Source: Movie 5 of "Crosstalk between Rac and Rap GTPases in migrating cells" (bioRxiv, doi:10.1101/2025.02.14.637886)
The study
The authors use fluorescent activity sensors and light-based perturbations in living A431 cells (human, keratinocyte-derived cancer line) to study how the small GTPases Rap and Rac relate to each other.

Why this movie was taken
It is a perturbation test in one A431 cell, filmed by TIRF, which shows signal near the attached cell surface. Left: constitutively active Rap1a (G12V) fused to mTurquoise2 and eDHFR. Right: Rac activity sensor, mCherry-3xp67phox-GBD, which moves to the membrane where Rac is active. A HaloTag membrane anchor is also expressed (not shown). A 200 ms, 405 nm pulse at a diffraction-limited spot uncages a dimerizer meant to bring Rap1a to the membrane there. Below each image is a plot of signal inside the yellow circle (y, arbitrary units; x, frames); the blue vertical line marks the current frame. Frames are 10 s apart, clock -01:30 to 01:30 min:s; zero is presumably the pulse (not stated). No scale bar.

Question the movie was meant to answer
Does the Rac sensor signal change at the spot where Rap1a is targeted, and if so, when and for how long?

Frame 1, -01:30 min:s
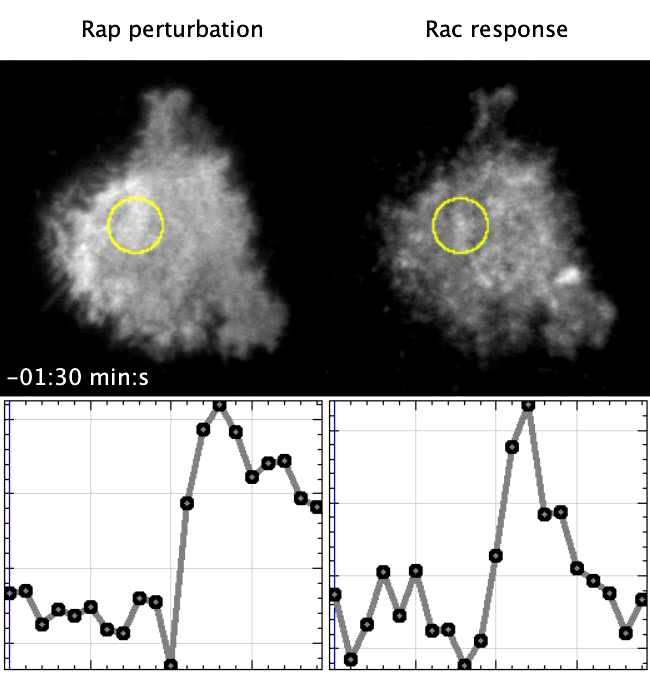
Rac and Rap1 are small GTPases that signal from the membrane when GTP-bound. In other work, Rac-GTP drives branched actin assembly and protrusion, while Rap1 promotes integrin adhesion and can recruit Rac activators such as Tiam1 and Vav2. This experiment asks whether Rap1 alone can raise Rac activity locally. The G12V mutation keeps Rap1a in its GTP-bound form, so the light pulse should control where Rap1a acts rather than whether it is active: the uncaged dimerizer should couple its eDHFR tag to the HaloTag anchor. The p67phox sensor binds Rac-GTP, so it should accumulate at the membrane wherever Rac is active.

The cell is now at rest, 90 s before the presumed pulse. Rap1a is spread across the attached footprint with no distinct focus in the target circle; it is probably largely cytosolic, and its brighter flank may reflect closer contact with the glass. The Rac sensor is mottled, and inside the circle it is no stronger than in many other areas, so any response must exceed this patchiness. One intense sensor patch near the opposite margin has no matching Rap1a peak, so closer contact alone is unlikely to explain it; it could be spontaneous Rac activity or a sensor-rich structure.

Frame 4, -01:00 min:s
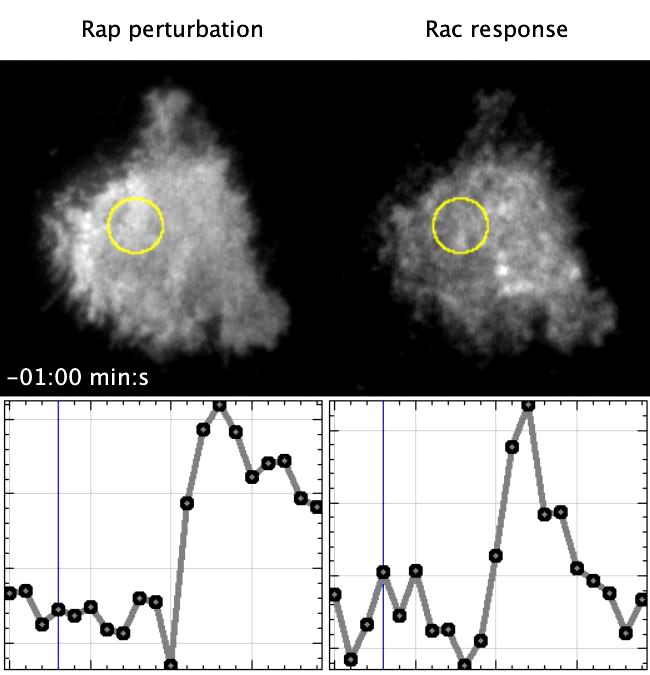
Rac activity is probably flickering on its own at the attached membrane while the Rap1a tool stays idle. The intense sensor patch near the margin dims within 10 s, flares again at -01:10 and fades to a remnant by -01:00, and new foci appear and rearrange in the cell interior, between that patch and the target circle. Rap1a-G12V keeps nearly the same distribution and its trace in the circle stays flat, as expected while the dimerizer is still caged. These foci therefore form without any visible local gathering of Rap1a.

Such turnover makes a fixed sensor-rich structure less likely for the margin patch. Short-lived Rac-GTP, switched on by GEFs and off by GAPs, would fit, although small ventral ruffles or moving vesicles carrying sensor could look similar. The cell outline barely changes, so no clear protrusion accompanies the foci. Inside the circle, the sensor dips and then recovers within its baseline fluctuation, which is the spontaneous variation a Rap1a-driven response must exceed.

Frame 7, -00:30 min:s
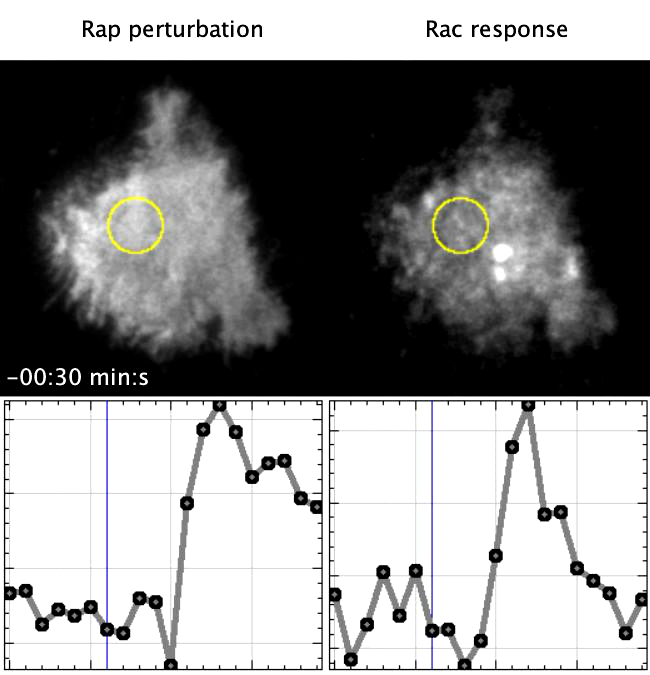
Rac activity probably keeps pulsing at preferred membrane sites without help from the Rap1a tool. Within 10 s the sensor patch near the far margin flares again, then narrows and dims by the end of the interval. Meanwhile an interior focus just outside the target circle grows over about 20 s into an intense patch, with a second one appearing beside it. On the circle's opposite side, toward the nearer cell edge, a smaller focus also brightens by -00:30. Recurrence at one place and local growth suggest an excitable process: Rac-GTP may reinforce its own GEFs until slower inactivation, perhaps by GAPs, catches up. Ventral ruffles or sensor-rich vesicles remain possible, since the cell outline barely moves.

Rap1a-G12V shows no matching foci and stays flat in the circle. It reports only where the tool is, so endogenous Rap activity at these sites cannot be excluded. Inside the circle the sensor ends slightly lower, within baseline variation. These nearby spontaneous flares mean that timing, as well as location, must link any later rise to Rap1a.

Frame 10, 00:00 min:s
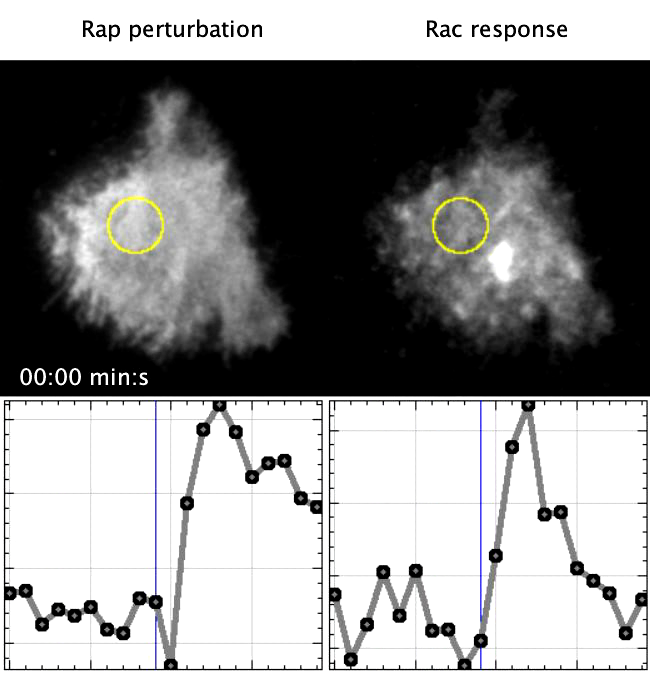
The cell still shows only its own Rac dynamics at clock zero, with no sign yet that the Rap1a tool has engaged. Rap1a-G12V forms no focus in the target circle and its trace remains at baseline, so either the pulse has not yet acted or too little dimerizer has linked eDHFR to the membrane anchor. Inside the circle, the Rac sensor falls to a low 10 s earlier and recovers slightly, still within its earlier variation.

Outside the circle, the two interior Rac foci join by -10 s into one elongated patch that persists, as if Rac activation spread across the short gap between them. The margin site flares again at -10 s and disperses within 10 s. That brief recurrence still fits pulsed Rac activation, but the lasting interior patch fits a short excitable pulse less well. Sustained local GEF activity, a ventral ruffle or clustered sensor-rich membrane could explain it.

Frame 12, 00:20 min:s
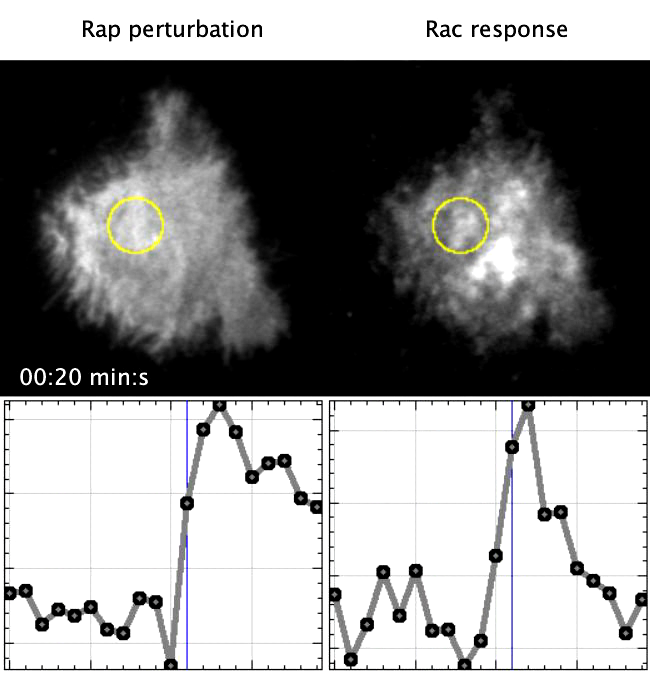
The Rap1a tool has now engaged, and Rac activity rises at the targeted membrane within the same 20 s. At 10 s Rap1a-G12V dips by about 5% across the footprint, not just in the circle, so a bleached spot does not explain it; bleaching of a mobile pool that mixes within seconds, or a change in contact with the glass, might. By 20 s Rap1a climbs well above baseline in the circle. That fits a pulse shortly after clock zero, followed by uncaged dimerizer capturing eDHFR-tagged Rap1a from the cytosol onto the anchor. The gain extends beyond the circle toward the interior patch. The Rac sensor just passes its earlier maximum at 10 s, but rises across the rest of the cell too; a distinct local excess appears at 20 s, with new mottled foci inside the circle. Rap1a may be recruiting Rac GEFs.

Cause is not yet secure. The interior patch enlarges toward the circle, partly where Rap1a also gains, so it could share the response. However, it was active beforehand, and a focus near the lower margin flashes at 10 s without a matching Rap1a gain. A spontaneous pulse or a light effect could contribute.

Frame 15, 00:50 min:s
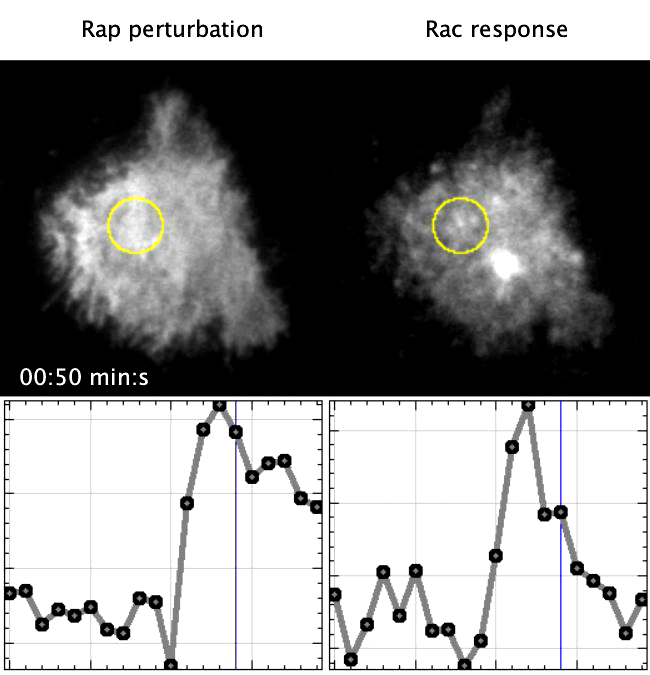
Rac activation at the targeted membrane is proving transient even though Rap1a stays recruited. In the circle, Rap1a-G12V climbs to a maximum at 40 s and has slipped only slightly by 50 s. The Rac sensor peaks earlier, at 30 s, loses about half its rise by 40 s, then holds there at 50 s, still clearly above its earlier range. Because G12V keeps Rap1a GTP-bound, loss of Rap1a activity is unlikely to explain the drop. Delayed negative feedback, such as Rac GAP recruitment or exhaustion of local GEFs, could cut Rac-GTP downstream of Rap1a.

Recruited Rap1a is not confined to the circle: its gain grows across the membrane toward the interior patch and includes the patch itself. Between 20 and 30 s that patch retracts into a compact body and nearby foci fade while Rac in the circle still rises. This weakens spread from the patch as the cause of the peak and favours a local effect of Rap1a, but Rap1a and Rac do not match point for point. The far-margin site also flares weakly at 30 to 40 s, so spontaneous pulsing continues. A coincident pulse or a direct effect of the light remains possible without a no-Rap1a control.

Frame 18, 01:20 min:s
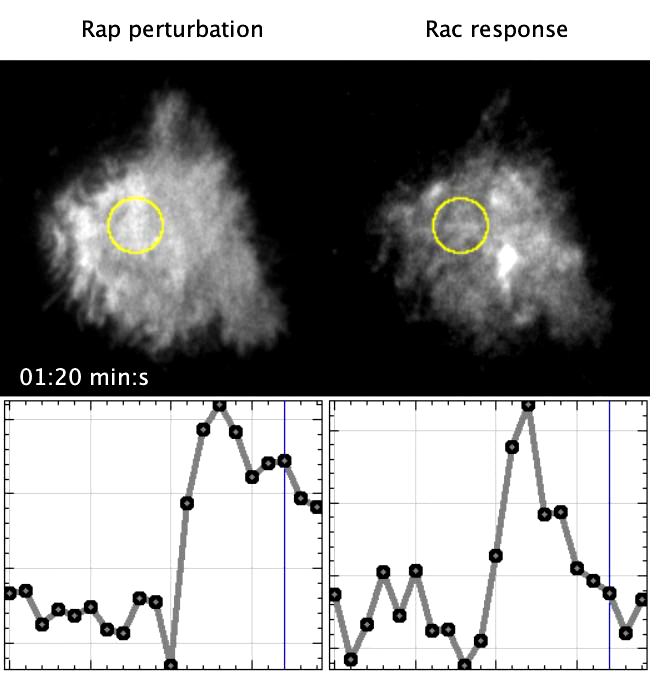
Rac at the targeted membrane has returned to its earlier range while Rap1a is still recruited, so the local response looks adaptive. In the circle, the Rac sensor drops to the top of that range by 01:00 and drifts further into it by 01:20. The sensor has also faded by about a tenth across the rest of the footprint, so the target may still hold a small excess. Rap1a-G12V dips, then holds about 70% of its rise; outward diffusion of anchored complexes or bleaching could explain the loss. The Rap1a signal now exceeds its 20 s level, when Rac was near its peak, so falling Rap1a alone does not account for the decline. Delayed GAP activity or loss of GEF activity fits better. Rho could contribute: other experiments show that Rac activates Rho and Rho inhibits Rac (PMC10724141).

The cell has not lost its capacity for Rac activation: the far margin flares at 01:00 to 01:10 and dims within 10 s, and the interior patch persists, narrower. A focus just outside the circle brightens to 01:10 and fades, close to where one flared at -00:30. That earlier flare, before any Rap1a recruitment, makes a spontaneous origin likely, though spreading Rap1a cannot be excluded.

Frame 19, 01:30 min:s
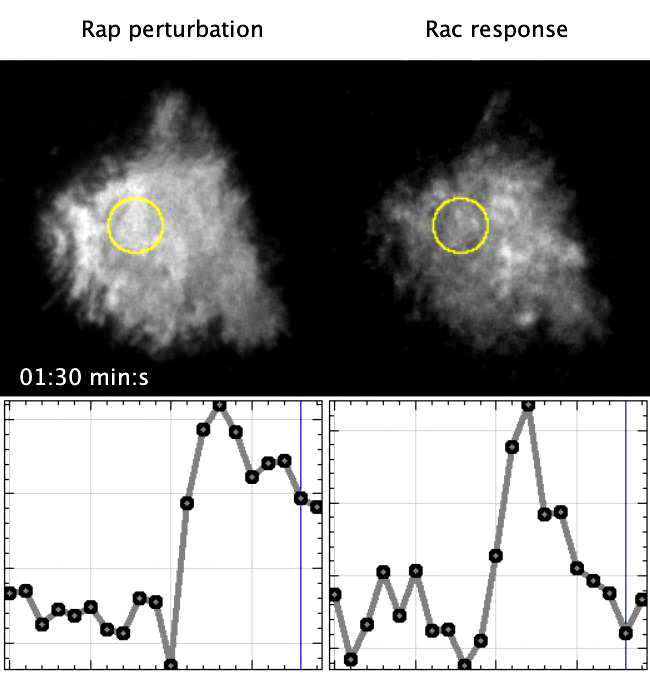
Rac at the targeted membrane is back near its pre-pulse level while roughly half of the Rap1a rise remains. In the circle, the Rac sensor falls to about its pre-pulse average, although general fading of the sensor may hide a small remaining excess over the surroundings. Rap1a-G12V drops again to near its 20 s level, when Rac was close to its peak, so similar Rap1a signals now accompany very different Rac activity. That fits delayed inhibition or a refractory state, though bleaching and sensor turnover limit exact comparison.

The interior Rac patch collapses within 10 s to a faint elongated remnant although Rap1a stays raised there, and the focus beside the circle fades. This makes a fixed sensor-rich structure less likely; rapid Rac inactivation, or a ruffle or vesicle leaving the attached surface, would fit. A small focus near the lower margin brightens, close to the site that flashed at 00:10, so local activation continues elsewhere.

Overall, this cell shows a Rac pulse of under a minute, peaking at 30 s, with no clear protrusion. Rap1a probably triggered it, but proof needs repeated cells and a no-Rap1a control.

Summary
Rac and Rap1 are membrane-signalling GTPases. Here, light is meant to place permanently active Rap1a at one membrane spot while a sensor reports Rac-GTP. Before targeting (-01:30 to 00:00), the A431 cell shows its own Rac dynamics: a far-margin site flares repeatedly, and interior foci merge into an intense patch by -00:10, without distinct matching Rap1a foci. In the circle, both signals stay within baseline.

At 00:10 Rap1a dips by about 5% across the cell, then rises in the circle by 00:20 and peaks at 00:40, consistent with capture from the cytosol. Its gain also covers membrane beyond the circle, toward and including the interior patch. Rac in the circle peaks at 00:30, loses half its rise by 00:40 and is within its earlier range from 01:00. Rap1a keeps roughly half its gain at 01:30. Rap1a may recruit Rac GEFs, with delayed GAP activity or GEF exhaustion then ending the response; Rho, which Rac activates and which inhibits Rac in other experiments (PMC10724141), is another candidate. The interior patch shrinks after 00:20 and collapses by 01:30. No clear protrusion follows.

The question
Yes: the Rac sensor rises at the targeted spot, but only transiently. It just passes its earlier maximum at 00:10, when the sensor rises across the rest of the cell too, shows a clear local excess at 00:20, peaks at 00:30, and stays about half raised at 00:40 and 00:50. It is back within the baseline range by 01:00 and near its average at 01:30, while Rap1a remains elevated. The sensor fades by about a tenth elsewhere in the cell, so a small excess may remain at the target.

The movie answers timing clearly, to within its 10 s sampling, but cause only partly. Rap1a is not confined to the circle, and the interior patch enlarges at 00:20. Its retraction by 00:30, while Rac in the circle still climbs, favours a local effect. Proof needs repeated cells and light controls without active Rap1a.

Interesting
1. Rac at the target falls while Rap1a persists: Rap1a is similar at 00:20 and 01:30, but Rac is high only at the first. This could mean adaptation or a refractory state. The mismatch is clear in this cell, but its mechanism is a guess. A second pulse at the same and a fresh spot, with Rac GAPs depleted or Rho inhibited, would test it.

2. The far-margin site flares repeatedly (about -01:30, -01:10, -00:50 to -00:40, -00:10, weakly at 00:30 to 00:40, and 01:00 to 01:10), suggesting an excitable Rac hotspot. Recurrence is clear; Rac activation is moderately likely. Faster imaging with a binding-dead sensor, membrane marker and adhesion marker would separate signalling from ruffles or vesicles.

3. The interior patch lasts over 90 s, enlarges at 00:20 as Rap1a gains there, and later collapses although Rap1a stays raised. In another A431 cell of this study (Movie 3), interior Rac-sensor patches show no consistent gain in the volume marker, so sensor recruitment is more likely than closer contact alone. Its link to the pulse is uncertain. Combined TIRF, epifluorescence and actin imaging, with Rac inhibition and mock pulses, would help.

